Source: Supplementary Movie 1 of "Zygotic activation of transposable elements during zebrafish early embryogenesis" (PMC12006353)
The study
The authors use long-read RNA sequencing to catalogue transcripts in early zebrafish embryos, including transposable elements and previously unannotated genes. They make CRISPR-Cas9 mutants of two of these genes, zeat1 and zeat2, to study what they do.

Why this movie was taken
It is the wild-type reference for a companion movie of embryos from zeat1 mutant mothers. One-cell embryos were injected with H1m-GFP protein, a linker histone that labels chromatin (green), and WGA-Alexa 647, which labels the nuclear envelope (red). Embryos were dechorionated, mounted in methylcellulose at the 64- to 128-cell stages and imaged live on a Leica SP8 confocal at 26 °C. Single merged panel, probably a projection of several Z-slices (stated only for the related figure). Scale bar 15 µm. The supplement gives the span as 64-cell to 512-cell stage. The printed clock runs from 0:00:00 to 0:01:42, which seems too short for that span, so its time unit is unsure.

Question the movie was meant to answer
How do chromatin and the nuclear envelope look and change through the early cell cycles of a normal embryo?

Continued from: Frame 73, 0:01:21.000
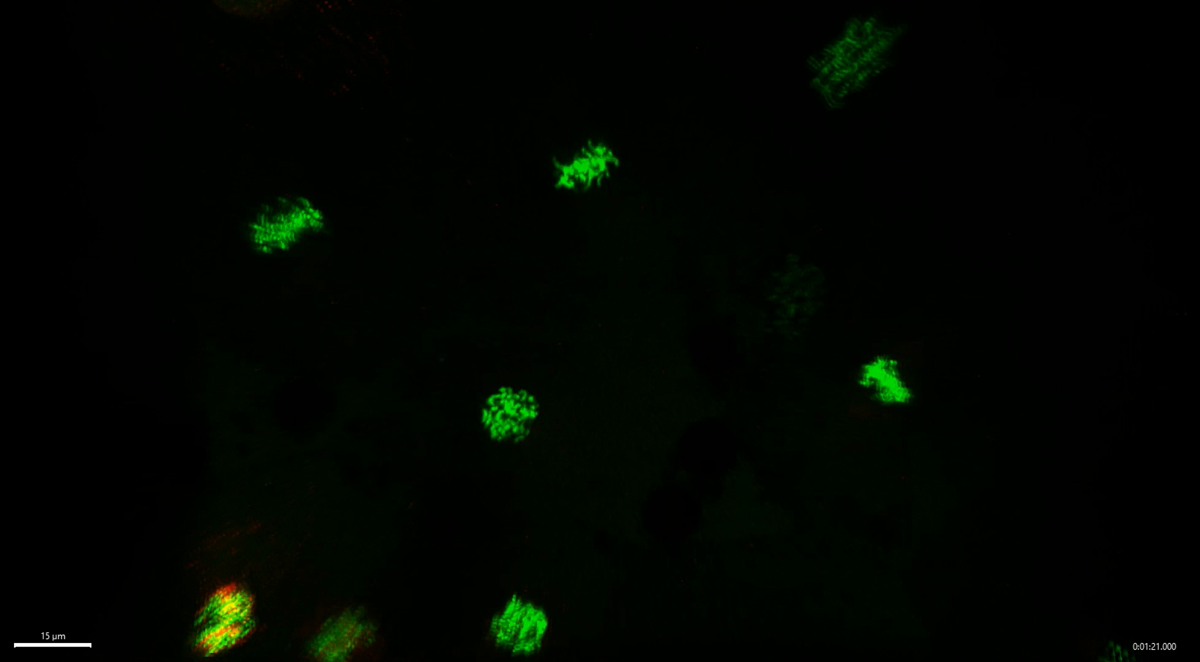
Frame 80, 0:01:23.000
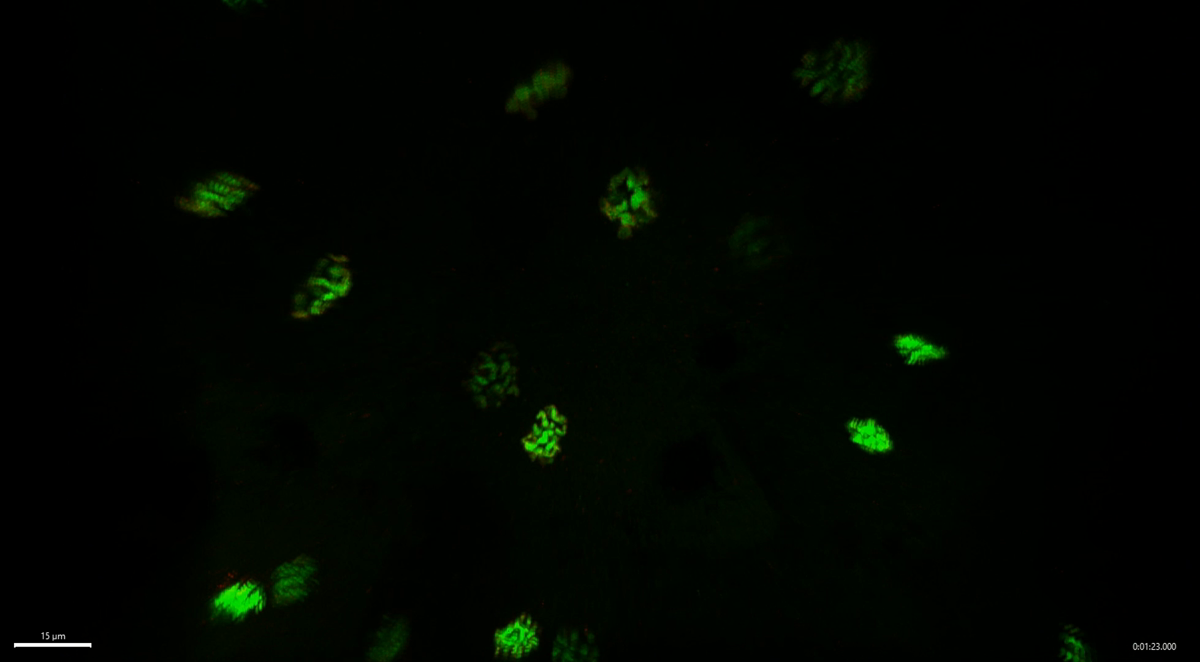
The blastomeres go through anaphase in sequence, and the leaders are already rebuilding envelopes. The upper and left plates split first; their H1m-GFP sister groups are now about 28–29 µm apart. The central and right-hand chromosomes separated later. The central sisters lie only about 16 µm apart in view and differ in brightness, supporting a spindle tilted through the depth, as the earlier end-on reading suggested.

WGA now edges the lumpy chromosomes of the upper, left and central sisters but hardly the right-hand pair, which are about 19 µm apart. This suggests envelope assembly follows each cell's own mitotic exit, probably as phosphatases reverse mitotic kinase activity. The bright lower-left chromosomes lost their WGA fully within one clock unit, after the others, and are only beginning to regain it. This supports later envelope breakdown there. Their dim, deeper neighbour split across its plate, giving two dim groups about 22 µm apart, one of which now lies beside the bright group.

A small H1m-GFP fragment briefly lagged between the upper sisters. It is no longer visible, so it may have rejoined one group or left the imaged depth.

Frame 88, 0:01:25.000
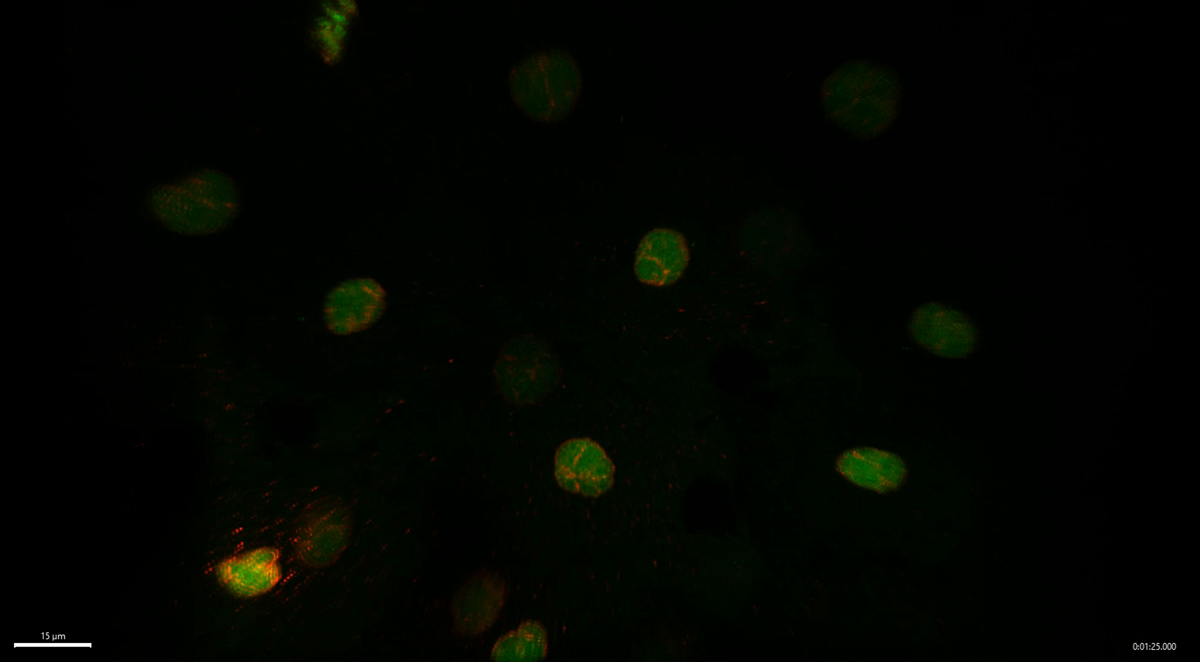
The blastomeres are leaving mitosis, and their karyomeres are merging into interphase nuclei. Rod-like chromosomes first became lobed bodies outlined by WGA, then most outlines smoothed within about one more clock unit. In the lower central nucleus, a rosette of lobes with WGA along their contacts became a round nucleus, about 12 µm across, crossed by branching strands. This strengthens the case that the strands begin as partitions between karyomeres. H1m-GFP dimmed and spread as chromatin decondensed.

Sisters kept separating after envelopes formed: the upper pair is now about 40 µm apart and the right-hand pair about 30 µm, probably pulled by growing asters. The right-hand pair also gained WGA, as expected from its later mitotic exit.

The bright lower-left chromosomes have become a WGA-rich, still-notched nucleus; their own sister is not in view. The dim neighbour beside it more likely pairs with the dim nucleus nearer the lower edge, since those two have moved apart from about 22 to 30 µm around their parent's position. A group at the upper edge remains rod-like, with WGA already on it, so it is probably later still. Puncta returned with the envelopes, densest around the lower-left pair.

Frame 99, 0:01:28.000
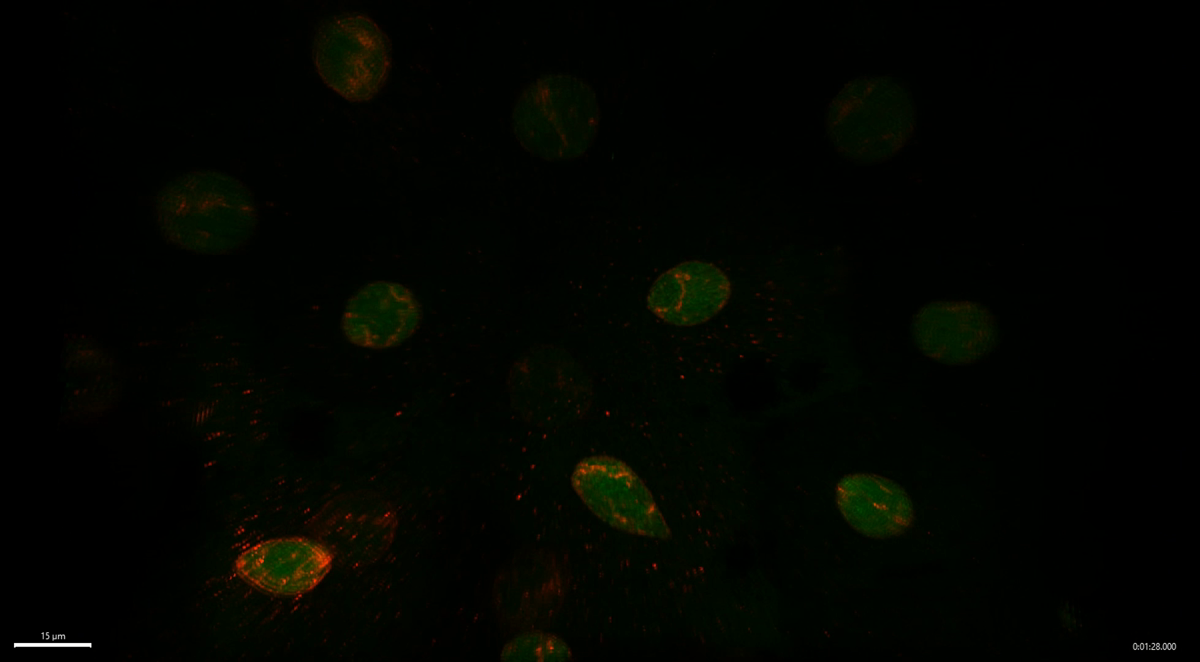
The blastomeres are in interphase, and their nuclei are filling out while some are pulled into new shapes. The late chromosome group at the upper edge rapidly decondensed and became a smooth WGA-rimmed oval about 17 µm long, confirming that it only lagged. The lower-left nucleus lost its notch as its lobes merged.

The lower central nucleus changed from a sphere about 12 µm across to a teardrop about 24 µm long, elongating early and then tapering. Dynein on the envelope probably draws it toward microtubules from opposite centrosomes, although pressure from surrounding cytoplasm is possible. The lower-left nucleus became lemon-shaped, about 19 µm long, but its nested contours are probably successive optical sections rather than membrane layers, so depth may exaggerate that stretch. The lower right-hand nucleus instead became rounder, so stretching is not uniform.

WGA strands shortened into brighter patches, many near the rim, but a curved partition persists in the upper central nucleus, showing that outer smoothing does not require complete internal clearance. Cytoplasmic puncta increased again, as in earlier interphases.

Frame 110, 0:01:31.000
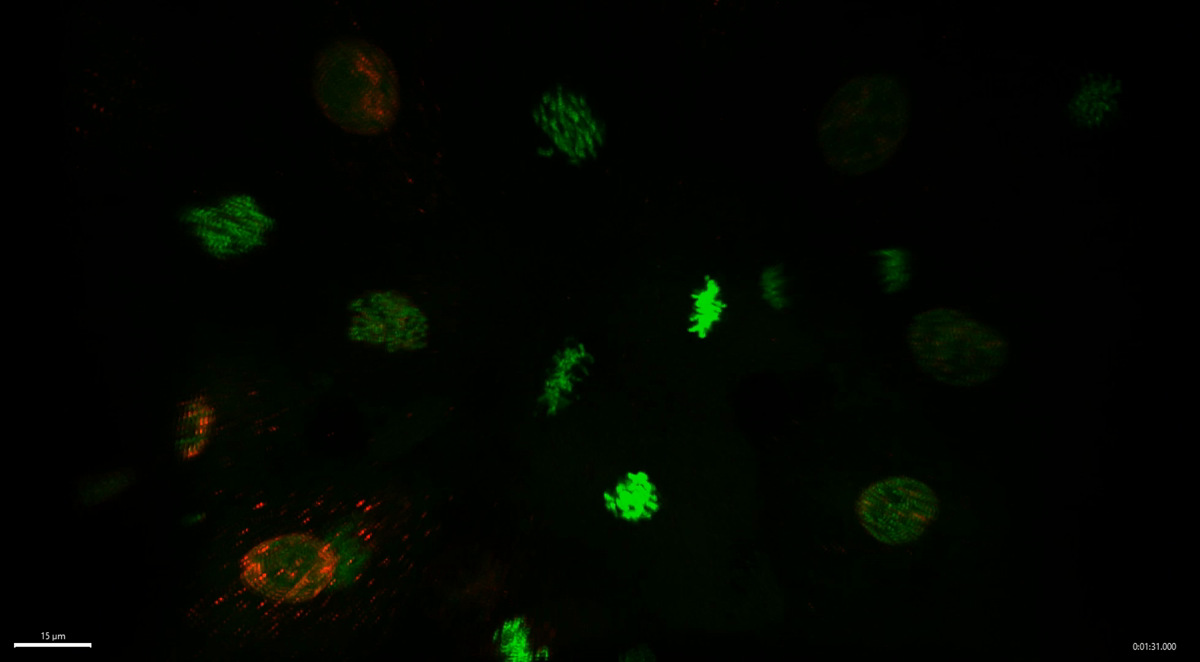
The blastomeres are entering mitosis in a wider stagger than before. In the teardrop nucleus, H1m-GFP first became granular against the envelope, leaving a hollow centre, while WGA still marked its rim. Within about one clock unit, chromosomes there and in the upper central nucleus had gathered into ragged groups with only traces of WGA beside them, then plates without it. The upper central nucleus and its sister above lost their envelopes in the same unit. The upper central nucleus kept its curved partition until then, so internal membrane can last until envelope breakdown. A neighbouring plate has already split into probable anaphase sisters about 24 µm apart, while the upper-left, right-hand and lower-left nuclei keep WGA.

The lower central plate now looks like a rosette, probably because its spindle turned through the depth, although overlapping early anaphase sisters are possible.

WGA puncta vanished around the central mitotic chromosomes but persist around the uncondensed lower-left nucleus. This argues against a detection change across the whole field and favours local cell-cycle control, perhaps mitotic phosphorylation dispersing nucleoporin stores.

These leaders reached envelope breakdown about nine to ten units after their parents, rather than eight, so the cycle has begun to lengthen. The stagger fits other work, in which zebrafish division cycles 7–9 share nearly one phase and cycles 10–12 become asynchronous (PMC13680386).

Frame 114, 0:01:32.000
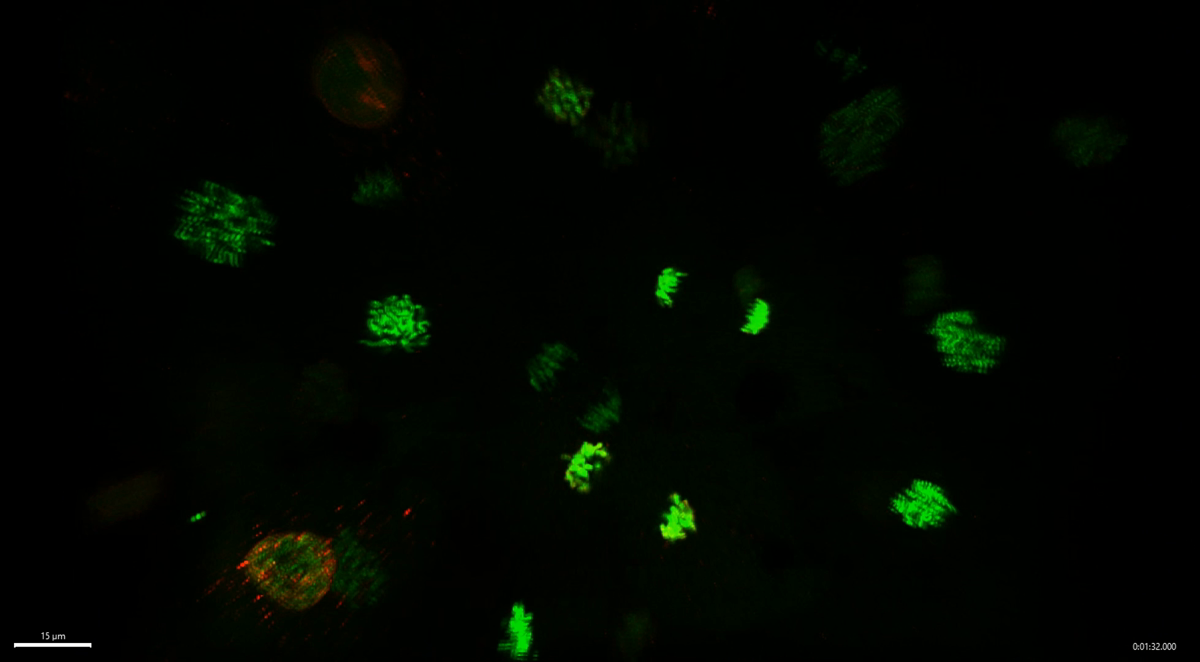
The blastomeres are progressing through mitosis out of step, with some rebuilding envelopes while others are just losing theirs. The central plate has split into H1m-GFP sister groups about 18 µm apart, with trailing chromosome arms and little WGA, as expected in anaphase. The rosette below it has become sisters about 20 µm apart that already carry WGA. This makes overlapping early anaphase sisters more likely for the rosette than I judged. The earlier probable sister pair has widened from about 23 to 34 µm, supporting that identification; its dimming could reflect decondensation or depth.

The two right-hand nuclei have meanwhile replaced their WGA rims with condensed chromosomes, so envelope breakdown there fits within about one clock unit. The upper-left nucleus stays intact. The lower-left one also keeps its rim, but many surrounding WGA puncta have gone, suggesting that cytoplasmic stores disperse before the envelope breaks down, perhaps as mitotic kinase activity rises, although a depth change could also remove them.

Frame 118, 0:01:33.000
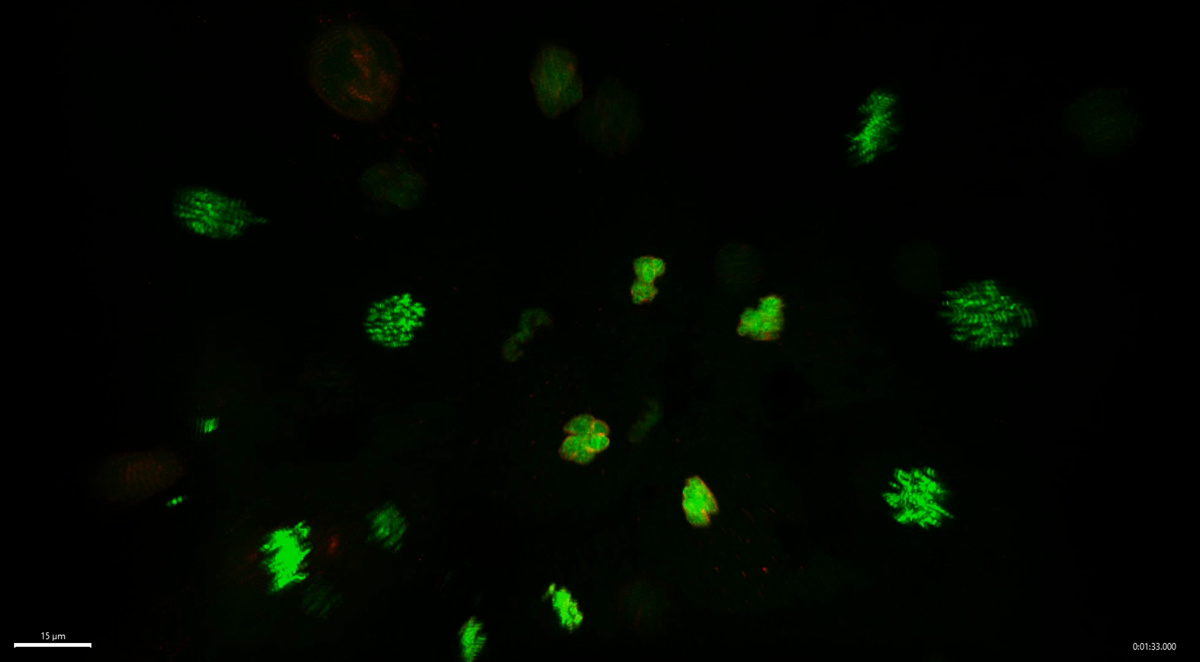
The blastomeres most advanced in mitosis are rebuilding nuclei. The central sisters went from rod-like anaphase chromosomes to WGA-edged, lobed bodies within one clock unit, while separating from about 19 to 24 µm. The lower pair, which gained WGA earlier, now has rounded lobes with bright WGA along their contacts. This is direct support for internal strands beginning as karyomere partitions, before fusion removes or rearranges them.

The bottom plate has split into sisters about 19 µm apart that are already gaining WGA along their edges while still compact. The lower-left nucleus has lost its rim and almost all surrounding puncta, and its chromosomes form a ragged plate. Its puncta thus dispersed partly before and partly with the envelope, as expected if rising mitotic kinase activity acts on both. Its dim neighbour probably divided too, giving two groups about 20 µm apart.

The right-hand chromosomes remain in prometaphase or metaphase, while the upper-left nucleus keeps its WGA and diffuse H1m-GFP, probably the last to enter.

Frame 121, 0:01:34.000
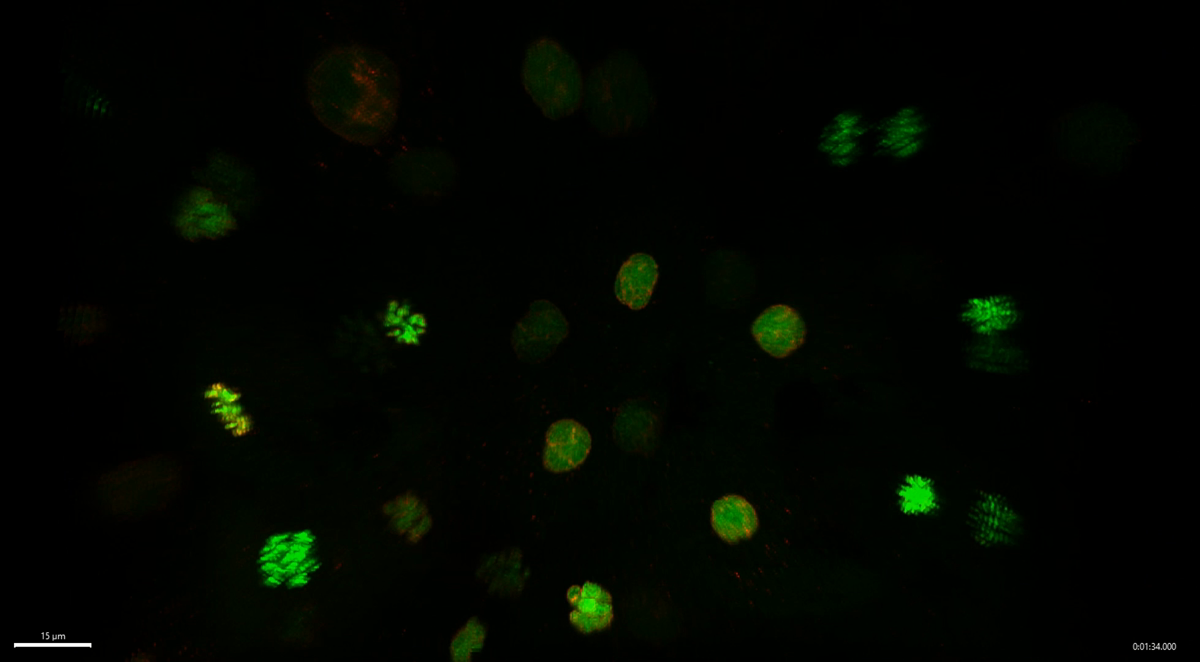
The blastomeres leading this mitosis have turned clusters of karyomeres into single nuclei within one clock unit. The lower sister that was a rosette of lobes is now round, about 10 µm across, crossed by branching WGA strands where the lobes had met. Its outer membranes thus merged before the internal partitions cleared, as in the previous cycle. H1m-GFP dimmed as chromatin decondensed, while sisters kept separating (central pair about 24 to 29 µm, lower pair about 25 to 36 µm), probably carried by growing asters.

The bottom pair, one phase behind, has become lobed bodies with WGA edges. At left, WGA now coats still rod-like chromosomes, repeating the assembly sequence seen earlier.

The right-hand cells have entered anaphase nearly together: three groups split into sisters about 8–16 µm apart, with little WGA. The lower-left chromosomes now show a broad face, so a tilted plate or early anaphase through the depth is possible. The upper-left nucleus still keeps its rim, internal WGA and nearby puncta, and remains uncondensed.

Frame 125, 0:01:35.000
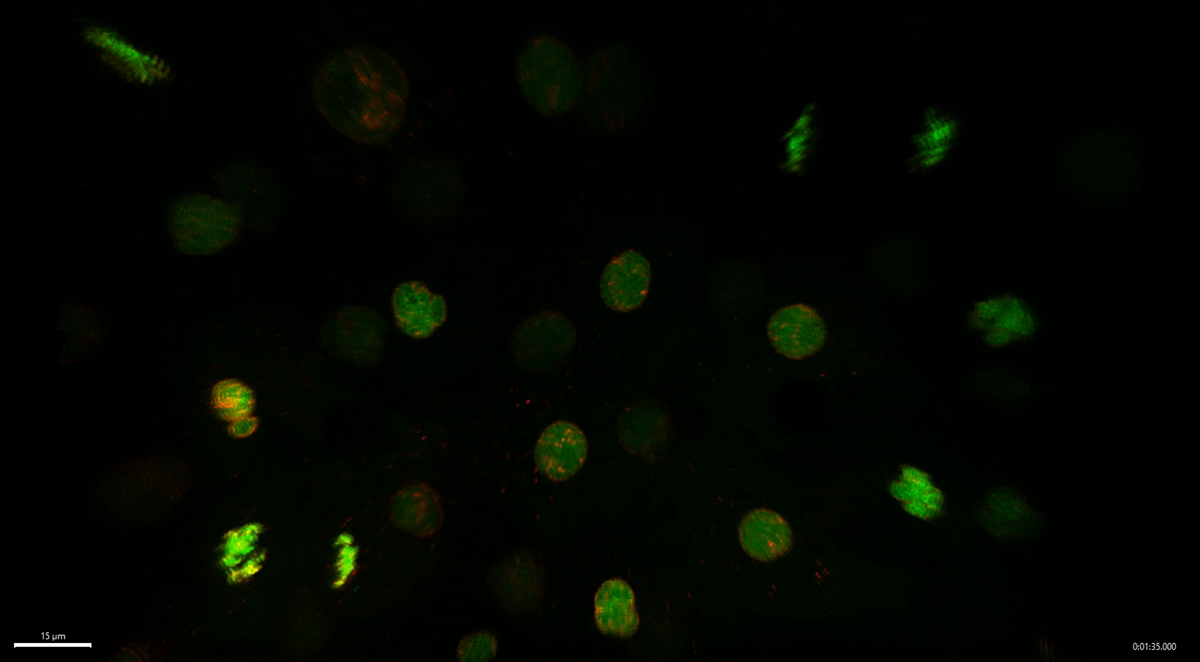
The lagging blastomeres are now passing through late anaphase. The lower-left chromosomes have resolved into sisters about 20 µm apart, already with WGA along parts of their edges, so their broad face was a tilted plate or early anaphase. The upper right-hand sisters sprang from about 12 to 27 µm apart, while the other right-hand groups are already softening into lumpy, decondensing masses.

Karyomere fusion is rapid but uneven. The left WGA-coated chromosomes became a round nucleus with a separate small body, about 5 µm across, pressed against it; this is probably an unfused karyomere that may still join. The nearby rosette is now a single nucleus with one notch. In the leading central nuclei, branching WGA partitions have broken into short bright pieces, as if internal membranes are fragmenting after outer fusion. Their sisters keep separating (to about 35 and 43 µm).

The upper-left nucleus still keeps its rim. A flat chromosome group at the upper-left edge carries WGA along its length, so it is probably a late anaphase sister seen edge-on rather than a metaphase plate; its cell too is behind the leaders.

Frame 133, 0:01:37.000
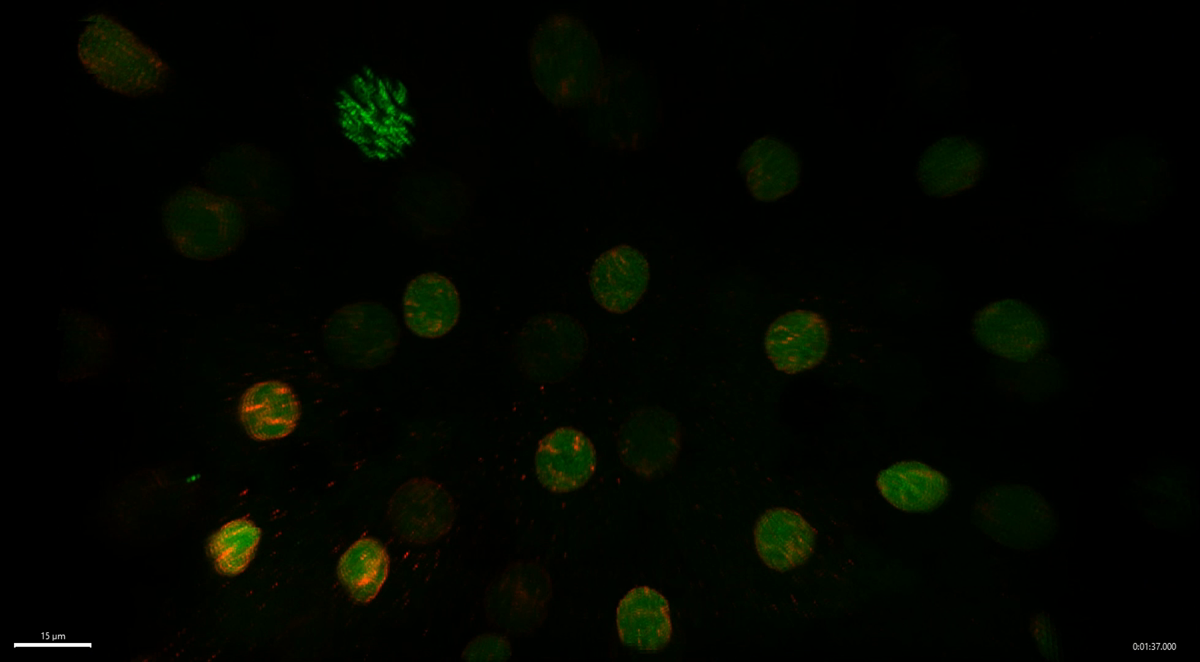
The blastomeres have split into two camps: most are completing nuclear assembly, while the upper-left nucleus has only now entered mitosis. That nucleus lost its rim within about one clock unit and its last internal WGA in the next, and its H1m-GFP became distinct rods scattered over about 15–18 µm, as in prometaphase. This is the cell whose chromosomes were still rod-like at the upper edge at 0:01:25, then about two units behind the leaders. It is now about six units behind them at envelope breakdown, so it inherited a delay and also took a longer interphase. This supports a cell-specific clock.

The flat, WGA-bearing group at the upper-left edge became a WGA-rimmed oval without splitting, confirming that it was leaving mitosis.

Karyomere fusion continued. The small body joined the left nucleus, or passed out of view, and the neighbouring notch closed. The lower-left sisters went from rods through lobes to smooth, tapered nuclei, moving from about 20 to 25 µm apart, probably drawn by asters, while WGA puncta returned around them. Thick WGA bars still cross several rounded nuclei, and in some leaders they look longer than before, so internal partitions are not simply fragmenting; rearrangement or infolding is also possible.

